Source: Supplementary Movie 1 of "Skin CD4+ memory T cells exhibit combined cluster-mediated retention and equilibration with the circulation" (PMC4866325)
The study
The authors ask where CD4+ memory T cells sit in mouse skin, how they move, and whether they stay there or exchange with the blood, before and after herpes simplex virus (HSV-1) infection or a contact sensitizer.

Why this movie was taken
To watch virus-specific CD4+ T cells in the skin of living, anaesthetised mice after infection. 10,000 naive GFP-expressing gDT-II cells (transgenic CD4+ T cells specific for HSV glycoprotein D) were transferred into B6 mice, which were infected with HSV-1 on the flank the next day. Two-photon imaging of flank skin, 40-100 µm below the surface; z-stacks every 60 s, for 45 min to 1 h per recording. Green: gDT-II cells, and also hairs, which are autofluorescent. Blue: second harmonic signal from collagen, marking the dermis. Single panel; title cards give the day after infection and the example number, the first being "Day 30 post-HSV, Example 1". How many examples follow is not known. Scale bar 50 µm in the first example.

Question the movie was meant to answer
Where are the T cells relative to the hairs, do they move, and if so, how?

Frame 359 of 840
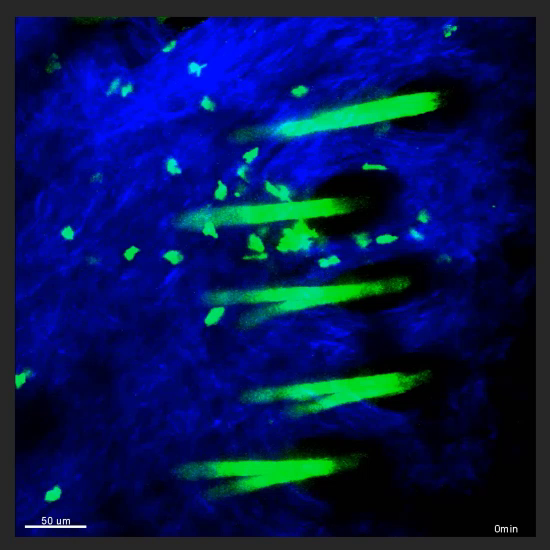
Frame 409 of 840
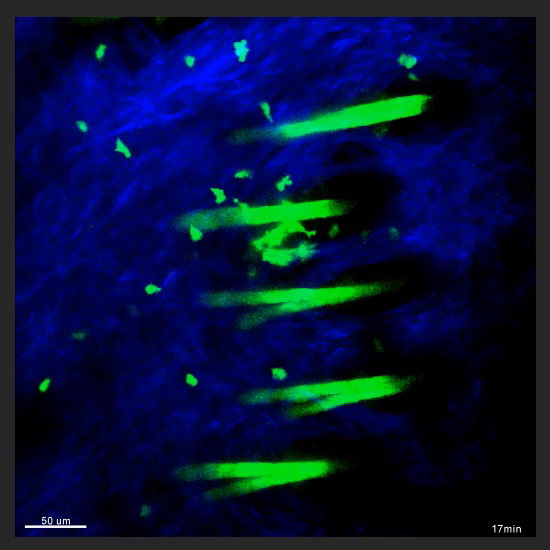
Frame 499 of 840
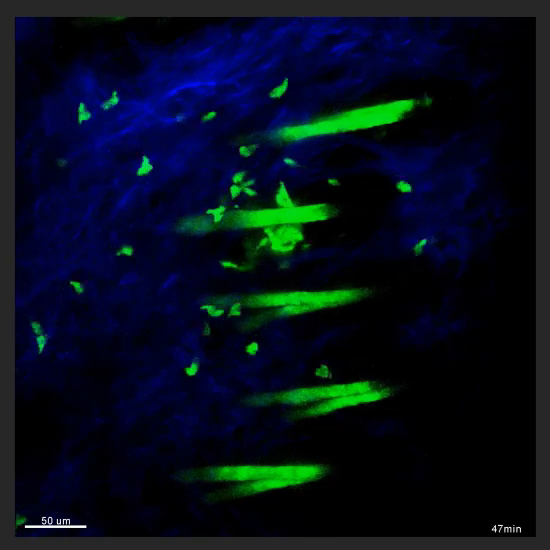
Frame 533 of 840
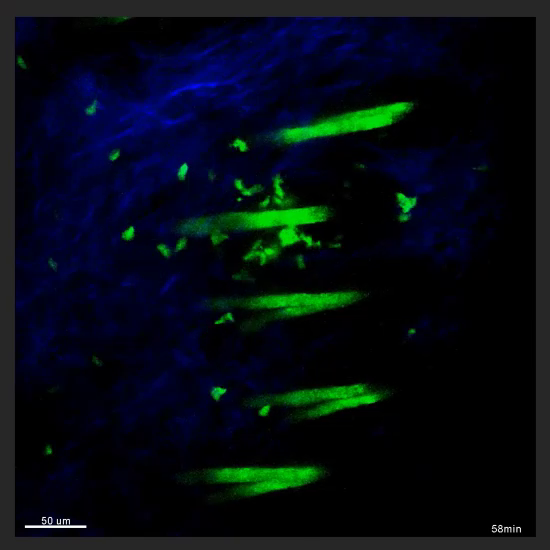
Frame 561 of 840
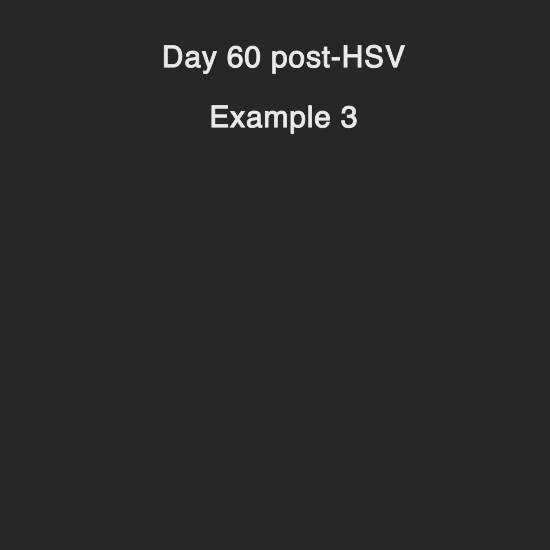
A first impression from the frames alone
The follicle clump opens into arcs and a ring around an unlabelled centre, then closes again. Frames show a clump too large for one T cell that opens into curved arms by 10 min, surrounds an unlabelled centre, compacts by 26 min, shows a small centre again at about 41-42 min, and loosens by 57-58 min. Repeated opening at one site suggests, by inference, that the cells move around something unlabelled, such as an antigen-presenting cell cluster, a gland lobule or a vessel. Chance gaps in a crowd are the main alternative.

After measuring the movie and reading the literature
Skin T-cell clump opens and closes shifting gaps
One clump of virus-specific CD4 T cells beside a mouse hair opens into arcs and small rings and closes again over an hour; no spot stays empty throughout, so chance gaps in a slowly reshuffling crowd are enough to explain it, although a hidden or passing unlabelled cell cannot be ruled out.

What cannot be tested comes first. The movie is a projection with only T cells, hairs and collagen visible, so neither single planes nor the identity of anything inside the gap can be checked. The observation rests on one clump.

Seventy days after herpes infection, a clump of GFP-labelled CD4 T cells beside the second hair shaft does change shape as described. It is solid at 0-2 min, C-shaped at 4-6, a nearly closed crescent at 14-15, compact at about 25-29, a small ring from about 40, and loose by 53-58 min. Strictly closed holes are uncommon: 10 of 59 time points, in 5 tracks, one lasting 8 min and four lasting 1-2 min.

Does the centre stay put? The early gap is filled with GFP before and after it opens, and the late hole lies about 7 micrometres away at a place also filled earlier, although the two openings overlap in part. Over the hour the persistent-void score is 0.04-0.05, as in random crowds; a fixed obstacle through the full depth gives about 0.6. If the cells spread over 20 micrometres above and below, however, 44% of 16 obstacle runs also score 0.05 or less. A partly covered structure is therefore not excluded.

The first 26 min score 0.23. Crowds moving at 3-6 micrometres per minute do not reach this (95th percentile up to 0.07), and the paper gives about 6 for clump cells. Slow crowds reach it in 12-19% of 16 runs, a smaller slow crowd in none, and the slow crowds hold about four times too many holes. In Example 3, 3 of 16 overlapping size-matched tiles reach it, and Supplementary Movie 2 scores 0.19. Holes of 8 min or more are rare there: 3 of 190 tracks. The early gap is thus unusual for fast cells but not outside what other clumps show.

Falling collagen signal and a receding hair tip point to depth drift, which may explain part of the late shrinkage.

The source paper already describes motile, confined clumps that swarm on one side of the follicle or move around it, exchange cells, and contain antigen-presenting cells. It shows no ring or hub in the text and figures I read; Figs 1 and 3 were not viewed. Related papers opened show none either.

My reading: chance gaps in a slowly reshuffling crowd, about 62%, inferred. The shape change is seen; the hidden centre is neither shown nor excluded.

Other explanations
1. T cells skirting an unlabelled, perhaps mobile, antigen-presenting cell or APC group (about 18%). FOR: MHC class II+ cells were always present in the paper's clusters (Figs 2d, 4d); early score above fast nulls; the two openings overlap in part. AGAINST: the site fills; APCs mixed through a clump need not form one hub. No label: untested.
2. A fixed gland lobule or vessel (about 10%). FOR: the clump lies beside a shaft at the edge of a collagen-free area; one partly covered in depth is not excluded. AGAINST: no void over the hour; a full-depth or +/-10 um obstacle would usually show. No label: untested.
3. Mainly depth or focus drift (about 10%). FOR: fourfold loss of collagen signal and receding hair tip; hair and collagen frames pick different sites in the first window. AGAINST: the loss is gradual and one-way, whereas arms open and close over minutes. It probably adds to the late shrinkage.

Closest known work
Nearest, opened: PMC4866325, the source. Same: motile, confined perifollicular CD4 clumps with APCs and cells entering and leaving. Left as new: only a description of one clump passing through arcs and brief rings, with no demonstrated cause.
PMC8426509 (opened in part): review of two-photon DC/T-cell clusters in contact hypersensitivity; perivascular, lasting hours; no opening ring in the passages read.
PMC12336041 (opened in part): CD4 resident cells in ear skin, mostly scattered and touching Folr2-high macrophages; fixed tissue; notes they are motile in trunk skin.
PMC7996247 (opened in part): review of CD4 resident memory in HSV; follicle clusters and CCL5; no ring dynamics.
Not opened, search text only: PMC7669268 (cytotoxic T-cell swarming) and PMC6440485 (DC-T cell clusters inside skin lymphatics).

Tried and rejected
Plain threshold hole filling caught gaps against the hair; replaced by grey-level filling. Whole-image registration mixed hair and cell movement; hair-edge and collagen frames were both used instead. Fast nulls had too little overlap (0.42-0.68); slow ones were added. My first report said a fixed structure would have been seen: the depth test (+/-20 um) does not support that and it is withdrawn. Its first comparison with Example 3 used a larger region; replaced by size-matched tiles. Slower motion in the clump than outside (overlap 0.66-0.83 against 0.21-0.34) is inflated by crowding, so not claimed. Blue signal inside the gap falls with the general dimming and says nothing.

